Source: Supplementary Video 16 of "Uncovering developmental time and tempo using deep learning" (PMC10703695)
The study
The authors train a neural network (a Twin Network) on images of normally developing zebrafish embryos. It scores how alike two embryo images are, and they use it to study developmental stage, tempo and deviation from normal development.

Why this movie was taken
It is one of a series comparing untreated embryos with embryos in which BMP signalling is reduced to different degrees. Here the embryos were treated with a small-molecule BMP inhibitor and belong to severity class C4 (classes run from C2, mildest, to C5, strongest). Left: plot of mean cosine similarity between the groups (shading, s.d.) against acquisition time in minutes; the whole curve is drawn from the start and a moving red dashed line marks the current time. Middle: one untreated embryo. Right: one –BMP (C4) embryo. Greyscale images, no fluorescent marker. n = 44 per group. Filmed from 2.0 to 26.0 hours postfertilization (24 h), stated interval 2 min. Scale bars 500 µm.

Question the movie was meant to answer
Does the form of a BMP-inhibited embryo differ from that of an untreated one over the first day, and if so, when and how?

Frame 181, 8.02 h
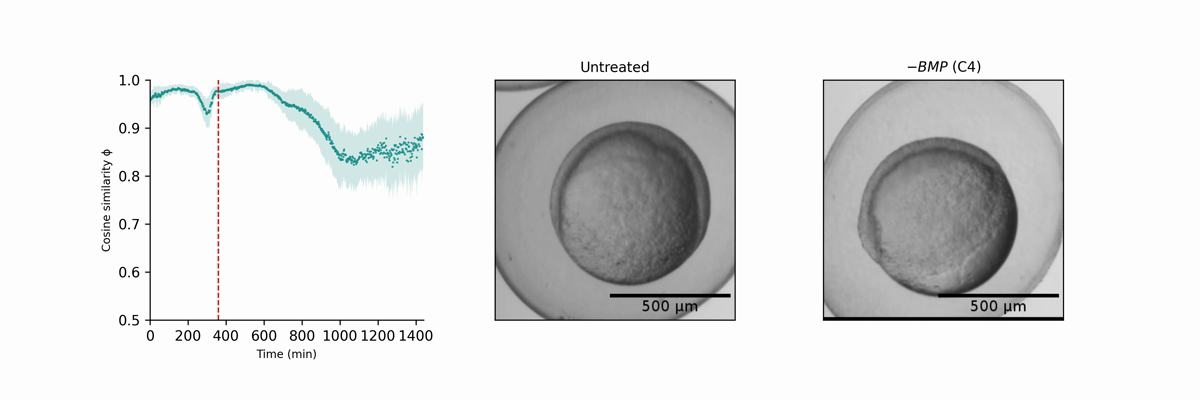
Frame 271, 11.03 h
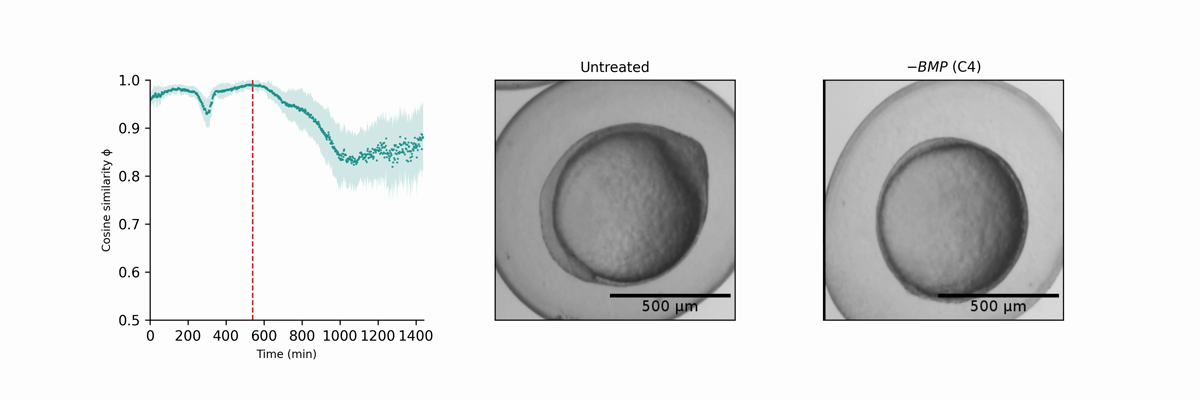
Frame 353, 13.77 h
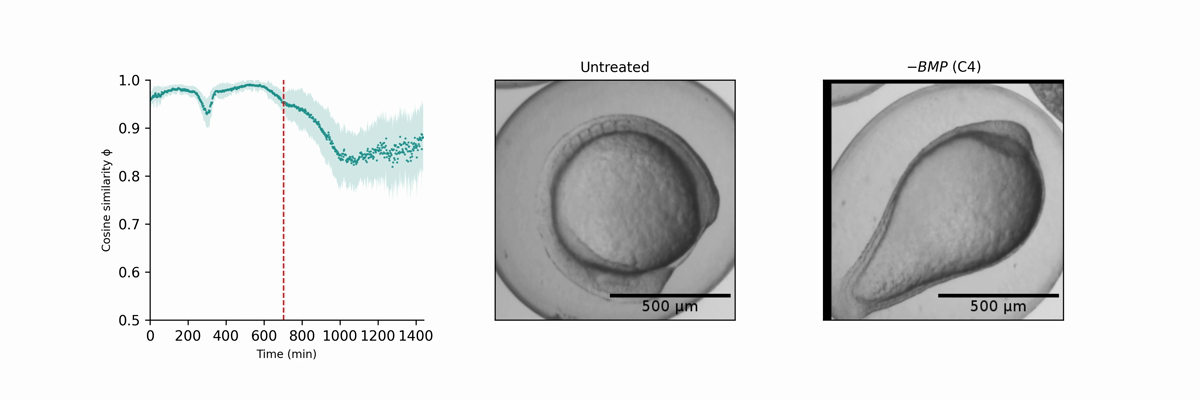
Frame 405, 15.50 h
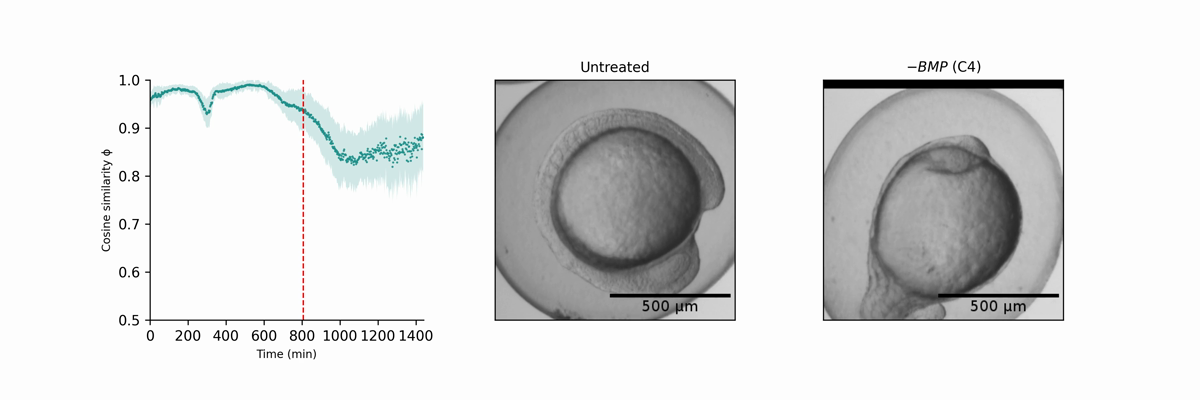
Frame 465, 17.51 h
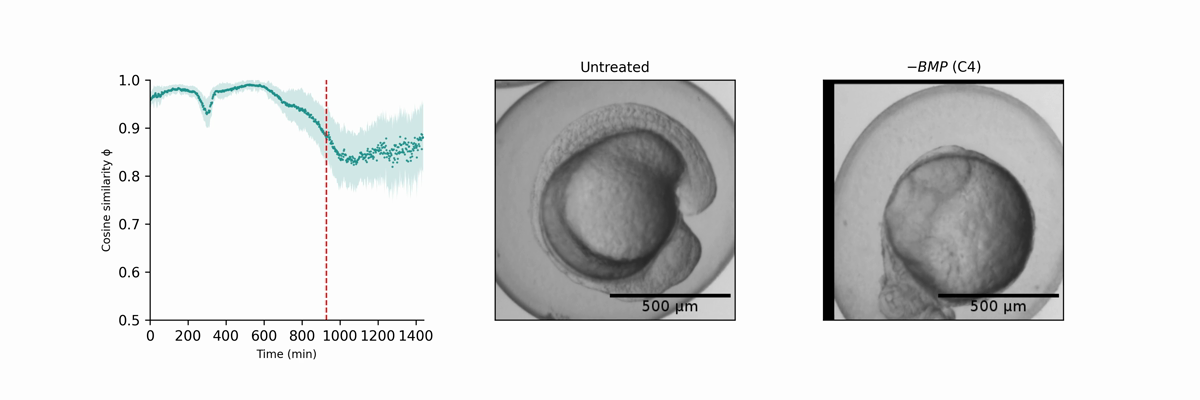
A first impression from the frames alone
The yolk elongates slowly, then rounds up faster without bursting as posterior tissue condenses into a knob. Frames: the treated yolk goes from oval (11.59 h) to a long pear whose neck still holds yolk (13.77-14.33 h), is largely rounded by 15.00 h and is nearly spherical by 15.50 h. Stretching takes over 2 h and rounding about 1 h. Tissue piles up just outside the closing neck as it rounds. Known: dorsalized zebrafish embryos elongate, and the strongest class often lyses. Inference: the C4 outcome may be decided mechanically here. Either a circumferential mesodermal band closes and expels yolk from the neck, or the band yields and yolk surface tension restores the sphere. The two make opposite predictions for tension at the neck. Part of the final rounding may be rolling (15.2-15.4 h), but the yolk is already shorter at 15.00 h.

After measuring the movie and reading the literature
Yolk stretches to a pear, then rounds again
In all five filmed zebrafish embryos with reduced BMP signalling that were examined, the yolk was stretched into a pear and later became round again, including in the one embryo that afterwards burst.

What cannot be settled comes first: brightfield movies of one embryo per condition contain no tension, no depth and no tissue label. The force that rounds the yolk is untested, and so is the frequency among the 44 embryos per class.

What is seen is clear. In the C4 embryo a nearly round yolk becomes a long pear and then rounds again. It measures 566 x 529 um at 10.9 h, 846 x 474 um at 13.6 h and 562 x 512 um at 15.7 h. Rounding is about 1.5 times faster than stretching and takes about 1.6 h. The first reader's description holds, with a milder asymmetry. Rolling is not the main cause, because width increases while length falls; the estimated volume drops by at most about 14%. A roll at 15.2-15.4 h does exaggerate the last step. The neighbouring untreated yolk stays nearly round.

Pear followed by rounding occurs in 5 of 5 BMP-reduced embryos: C3, C4, C5, swirl and unclassified inhibitor-treated. Three were measured and two judged by eye. Rounding is faster than stretching in the 3 measured, but by eye not clearly so in swirl. The one PCP-inhibited embryo makes no pear at 11-16 h, although its yolk becomes waisted much later.

These counts speak against rounding being where the C4 outcome is decided. Four of five embryos, from C3 to the null mutant, round without bursting in the frames viewed. The fifth rounds, then bursts at 18.0-18.4 h, after cell breakdown has appeared at its head end. One burst cannot show a rule, and published C5 embryos are reported lysing at 14-16 h, earlier than here.

The likeliest account is ordinary dorsalized morphogenesis: mesoderm spreads around the yolk, the axis extends and stretches it, and later the posterior part narrows and yolk returns to the body. Active closing (0.5) and surface tension after yielding (0.4) remain close rivals. The knob may be condensed tissue or a curled tail bud seen end-on.

The paper's two figures on this experiment show similarity curves, an ovoid embryo and a lysed one; the text and supplement passages searched do not describe rounding. The nearest paper opened describes ovoid bmp7a mutants, encircling somites and yolk rupture at 16 h. What remains is a small addition: a time course of rounding, and its separation from lysis in these five embryos. Measuring all embryos of each class would test it.

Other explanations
1. Projection (the embryo rolls and only looks shorter): contributes at 15.2-15.4 h, but width grows and estimated volume falls by at most about 14%; as main cause 0.05. 2. Band yields and yolk surface tension rounds the yolk: for, the end state is spherical; against, the neck tissue narrows and thickens as the neck empties. Not excluded, 0.4; closing and surface tension may act together. 3. Yolk leak: no debris in C4 during rounding; the small volume drop is weakly for it, 0.05. 4. Chorion confinement: the long axis nears the chorion in C4 and swirl, but C3 rounds with a shorter yolk; minor role 0.1. 5. Cropping or tracking artefact: crops shift and show black padding, but the sequence does not depend on position, 0.02.

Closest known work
Nearest: PMC8964609 (opened, passages): bmp7a mutants ovoid at 11 hpf, somites extend ventrally at 13-15 hpf, and ventral fusion of somites makes the yolk cell rupture at 16 hpf. Same: elongation, encircling somites and a mechanical account of rupture. Different: no yolk rounding in the passages read; rupture is earlier than in the one burst here. PMC7478894 (opened, passages): C5 embryos have an elongated axis and somites around the circumference at 12-14 hpf and are lysing at 14-16 hpf; this runs against C5 and swirl embryos always surviving as in these movies. PMC10250202 EmbryoNet (opened, passages): same laboratory, C3, C4, C5 taken as 30, 60, 100% severity; no yolk mechanics found. PMC3907431 (abstract only): BMP inhibition in killifish splits the axis. Left as new: the time course of rounding, and its occurrence without rupture in 4 of 5 embryos and before rupture in 1 of 5.

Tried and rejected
Sobel silhouettes leaked into the scale bar and chorion. First polar tracing jumped to the frame border. The revised tracing worked for C4, mostly for C3 and C5, but failed for several swirl frames at about 13.2-14.0 h (volume jumps to 183) and for unclassified -BMP, judged by eye; C5 tracings fail after about 17.5 h, and some later C3 ones. Inscribed-circle diameter fails where the head notches the outline. Searches found no description of yolk rounding in dorsalized embryos, but cover only titles and abstracts of open papers.

